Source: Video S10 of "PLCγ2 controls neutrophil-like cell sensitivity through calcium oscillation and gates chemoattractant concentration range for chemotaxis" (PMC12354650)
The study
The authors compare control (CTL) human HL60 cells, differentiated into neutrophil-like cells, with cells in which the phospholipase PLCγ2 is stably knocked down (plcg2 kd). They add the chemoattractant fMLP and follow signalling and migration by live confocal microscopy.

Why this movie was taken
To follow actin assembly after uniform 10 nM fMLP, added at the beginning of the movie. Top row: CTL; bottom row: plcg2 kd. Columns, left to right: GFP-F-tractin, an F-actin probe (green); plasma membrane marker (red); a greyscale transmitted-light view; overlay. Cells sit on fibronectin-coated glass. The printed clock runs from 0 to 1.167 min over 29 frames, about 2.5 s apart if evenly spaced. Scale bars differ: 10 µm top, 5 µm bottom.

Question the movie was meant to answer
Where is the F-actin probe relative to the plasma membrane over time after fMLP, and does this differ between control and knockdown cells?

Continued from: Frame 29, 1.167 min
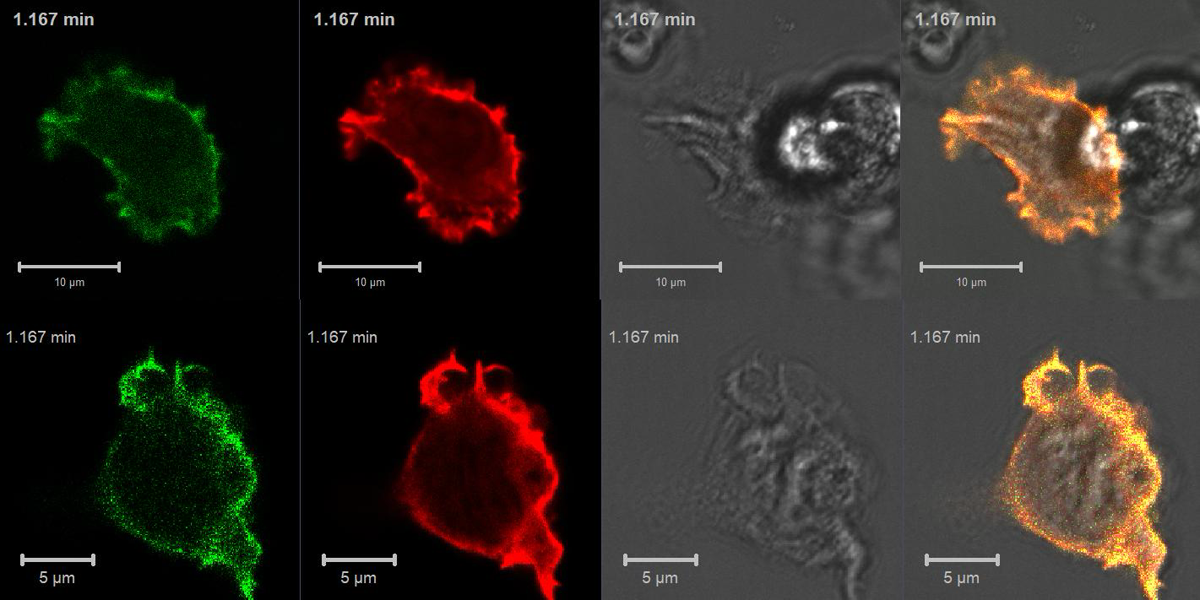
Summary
Neutrophil-like cells protrude by building branched actin beneath the membrane; in other work, fMLP receptors drive this through Gβγ, Rac and Arp2/3. Both cells were already asymmetric at 0.000 min, with F-tractin concentrated in ruffles on one side. fMLP probably arrived near 0.042 min at the knockdown and 0.083 min at the control, where transmitted light shows the same streaks that accompany dye-marked ligand in another of the study's movies. Cortical rims then strengthened, in the control about 2.2-fold by 0.208 min and in the knockdown to a peak at 0.250 min. The timing fits a global actin response, but in both cells the membrane marker rose with F-tractin, so refocusing or membrane wrinkling could also explain it. The control smoothed by about 0.54 min without losing its rim, raised new spikes by 0.708 min, and showed lobed sheets from 1.000 to 1.167 min. The knockdown's smooth flanks had lost about half their peak F-tractin by 0.708 min, while its ruffles continued, gathered into thicker bands by 0.875–1.000 min, and formed cup-like folds on the upper lobe until the end. Neither cell became quiet, although the knockdown's total signal in section fell by about a third after 0.875 min. Activity moved from place to place, probably through local Rac–Arp2/3 switching, which the movie does not measure.

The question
The movie answers this partly. F-tractin lies mainly at the plasma membrane in both cells, as a rim and in ruffles, spikes and sheets, with a weaker interior signal. In the control it changes from one-sided (0.000) to around the cortex (0.208), then marks spikes (0.708) and sheet margins (1.000, 1.167). In the knockdown it reaches most of the rim by 0.208 but stays richest in the ruffles on one side. Relative to the membrane there is little early change: the control's rim ratio of F-tractin to marker stays near 0.35 through 0.458 min and the knockdown's smooth-flank ratio fluctuates around 0.5. Later rises in the control coincide with a nearly saturated marker. The two signals are almost proportional within the control, so folded membrane, section or optical crosstalk cannot be separated from actin recruitment. The knockdown ruffles more broadly, but its flank rim subsides while the control's does not, so a simply more persistent response is not supported. A PLCγ2 effect is not established from one cell of each type with different starting states, focus and magnification. In other work, knocking down the Ras inhibitor CAPRI, which calcium helps bring to the membrane, gave excessive actin assembly at saturating fMLP but still transient assembly at 10 nM (PMC9630474). A subtle difference at this dose would therefore be unsurprising if PLCγ2 acts through CAPRI, which is a guess here.

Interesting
The knockdown keeps most ruffling on the side already active at 0.000 min, despite a uniform stimulus: that side holds about 70–80% of its F-tractin throughout on roughly half the area. Pre-existing polarity could bias where Rac responds. The persistence is clear, the cause uncertain. Many cells with a Rac sensor and a rear marker, imaged before and after fMLP, would test it.

Both cells curl ruffles into cups, the knockdown's upper lobe most clearly from 0.958 min and the control near the same time, but no closure is seen. The knockdown's round void lies where transmitted light shows a dark spot about 1 µm wide at 0.000 min, so it probably predates fMLP. The control's early ring leaves a round compartment after its bright outline fades at 0.500 min, also favouring a vacuole. Fluorescent dextran added with fMLP, with z-stacks, would separate old vacuoles from new uptake.

The control's rounded body becomes a broad, lobed footprint, from about 118 µm² at 0.917 min to 198 µm² at 1.167 min. A faint veil was already close to the final margin at 0.958 min, so a section moving toward the glass explains part of this; the slower growth that follows could be spreading on fibronectin. TIRF imaging with integrin blockade would separate these.

